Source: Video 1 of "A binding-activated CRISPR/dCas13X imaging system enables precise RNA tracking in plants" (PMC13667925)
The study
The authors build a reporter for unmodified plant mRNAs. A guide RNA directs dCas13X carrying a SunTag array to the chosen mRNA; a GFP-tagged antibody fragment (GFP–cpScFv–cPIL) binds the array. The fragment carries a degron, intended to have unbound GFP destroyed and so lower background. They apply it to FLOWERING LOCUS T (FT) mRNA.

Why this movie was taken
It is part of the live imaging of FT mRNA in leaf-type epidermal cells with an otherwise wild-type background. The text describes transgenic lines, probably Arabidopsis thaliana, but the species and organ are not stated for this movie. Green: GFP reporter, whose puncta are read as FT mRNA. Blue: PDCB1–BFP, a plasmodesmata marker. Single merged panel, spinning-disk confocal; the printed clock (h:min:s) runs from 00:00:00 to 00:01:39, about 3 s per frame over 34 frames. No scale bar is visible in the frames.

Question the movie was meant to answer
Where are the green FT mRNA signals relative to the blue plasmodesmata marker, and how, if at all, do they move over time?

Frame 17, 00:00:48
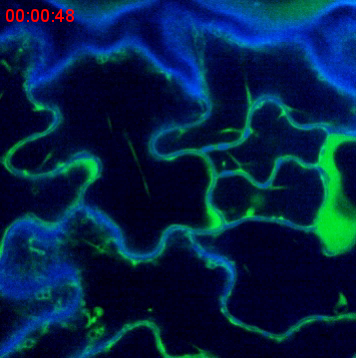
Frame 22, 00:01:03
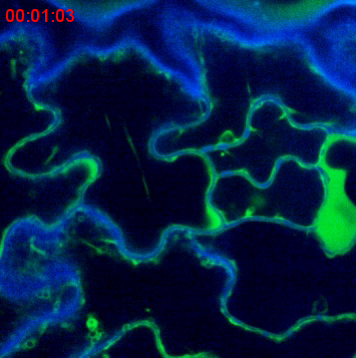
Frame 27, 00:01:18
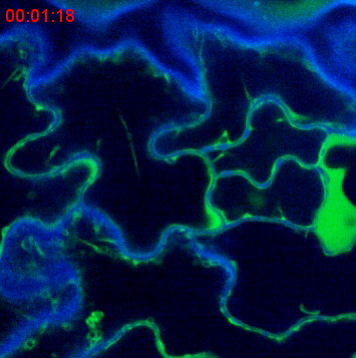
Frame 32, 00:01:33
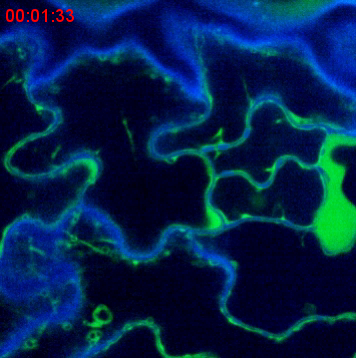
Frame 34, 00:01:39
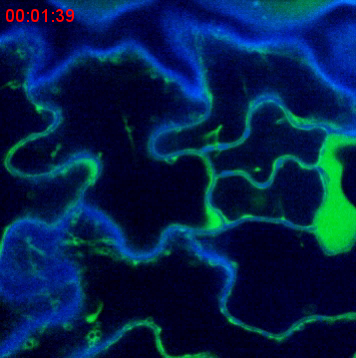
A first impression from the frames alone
Cytoplasm converges on the same marked wall segment from both sides within about 9 s and stays there. Seen: in the lobed cell a strand bends from an arch (48–51 s) to a hook (54 s) to a loop on the cortex (57 s). Over the same 48–57 s, the compact GFP body in the small cell moves toward the opposite face of that wall. Both structures then stay near this segment to 99 s, as a loop then tent on one side and a dot then forked strand on the other, and their feet end up facing each other. The notes describe each side but do not treat the shared timing and shared persistence as one event. Inference: a common wall or plasmodesmal site might anchor cytoskeleton on both faces, or a signal might pass between the cells. Chance is a serious alternative because strands are numerous, and no GFP is seen inside the wall.

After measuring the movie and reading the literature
Cytoplasmic strands facing across a wall: probably chance
In one pair of neighbouring leaf cells, moving threads of what looks like cytoplasm end up facing each other across the same piece of shared wall, but one thread was already there half a minute earlier and such pairings (7 of 29 tracked threads) are not clearly commoner than chance.

A pavement cell is mostly vacuole, crossed by thin threads of cytoplasm whose feet slide over the cortex. The first reader noticed two threads, in neighbouring cells, reaching the same stretch of shared wall together and staying. The tests that would settle a cause (actin and tonoplast markers, volumes, drug treatment) cannot be run here. I asked whether the pairing exceeds chance.

The picture is real, but it is one event in one cell pair. Between 48 and 57 s the lobed-cell thread folds onto the wall as a loop while a compact GFP body in the small cell moves about 8 px towards the opposite face. Local change peaks in both cells at frame 19, with no stage jump or field-wide focus step. Both remain to 99 s, their feet facing near a gap between two PDCB1 patches.

The histories differ. The small cell already had a faint strand on that face from about 12 s, and its body had left the lower wall by about 21 s. The lobed foot slid along the wall through the first 48 s. Only the final steps coincide.

How often would that happen anyway? Over eight traced walls, 7 of 29 tracked feet faced a partner, against 4.85 expected (p = 0.17). Coincident arrivals were 3 against 2.7 (p = 0.68). An automatic test gave 48 against 44 (p = 0.37), although it would have detected an added 10% of paired feet. The grp7 movie, with the same control, gave 42 against 50. S2 had too few strands.

Some results lean the other way. On this wall 3 of 4 small-cell tracks face a partner (p = 0.09). Counted by frame, the excess is 21 against 8.5 at one setting (p = 0.045) and weaker at others; without the discovery site it is 16 against 6.2 (p = 0.09). Brightness on the two faces is correlated at four blocks of this wall beyond any time shift, though slow signals inflate this. The wall was also chosen because it looked paired.

A plasmodesmal anchor predicts that feet prefer marked wall. Here they do not, and one facing pair slides along poorly marked wall. One side of another wall did show preference (p = 0.02, one of eight). Formin tethering at plasmodesmata makes an anchor conceivable, not shown.

The source passages describe puncta crossing, not facing threads; S5 Fig shows another movie, and Fig 6B was unavailable. Mobile strands and GFP-marked tips are known. Chance is likeliest, about 82%; an anchor on this wall stays possible.

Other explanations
1. Shared anchor in or at the wall for strands on both faces (about 10%). For: 3 of 4 small-cell tracks on this wall face a partner (p = 0.09); final feet near the gap between PDCB1 patches; wall W2 side one feet prefer PDCB1 (129.2 against 111.5, p = 0.02, one of eight tests by eye-traced side). Against: no PDCB1 preference on this wall; the pair near arc 120 slides on wall low in PDCB1; no excess in S3. The deciding tests (actin and tonoplast markers, volumes, latrunculin) cannot be run.
2. A signal or force passing between the cells (about 3%). Against: small-cell strand present over 30 s earlier; arrivals no better than time-shifted. Not directly tested.
3. FT mRNA crossing at this site (about 2%). Against: both structures coexist and no punctum is seen crossing. Midline GFP in the gap rises from about 112 to 127, but an unmarked stretch also rises (114 to 135) while the loop lies on it, then falls to about 105; blur suffices. No non-targeting control movie exists among those opened.
4. Focus or stage artefact (about 3%). Against: no field-wide step at 48-57 s; but frame 26 has one (4.18 against about 3.3), so the later joint shape change there is unsafe. One plane cannot show that the feet meet at the same depth.

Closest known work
PMC4411111 (opened, passages), nearest: transvacuolar strands, sheets and bulbs in Arabidopsis are transient and mobile, strands need actin, and free GFP marks strand tips. Same: shape and motion, and that plain GFP suffices. Differs: no facing strands in two cells in the passages read. Left as new: only the unproven pairing on one wall.
PMC6126924 (opened, passages): AtFH2 proposed to tether actin at plasmodesmata; makes an anchor possible, no facing strands in passages read.
PMC12416715 (opened, passages): BRK1 at cell edges and pit fields; same lead, same difference.
PMC13667925: source, opened in passages.
Alignment of strands or actin across neighbouring cells in wounded tissue is recalled from memory only; two searches did not find it.

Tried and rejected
Field-wide focus or stage step at 48-57 s (none). GFP entering the wall gap as transfer (blur suffices). PDCB1 as docking cue (not on this wall). Facing level correlation (raised on this wall but inflated by slow signals). Time-shifting feet on this wall: unshifted 21 matches, falling to 11 for intermediate shifts but rising to 28 for others, so slow drift makes this test uninformative. Along-wall shifts by foot and by track. Automatic test on S1, S3 and S2, with positive control on S1 and S3 added.

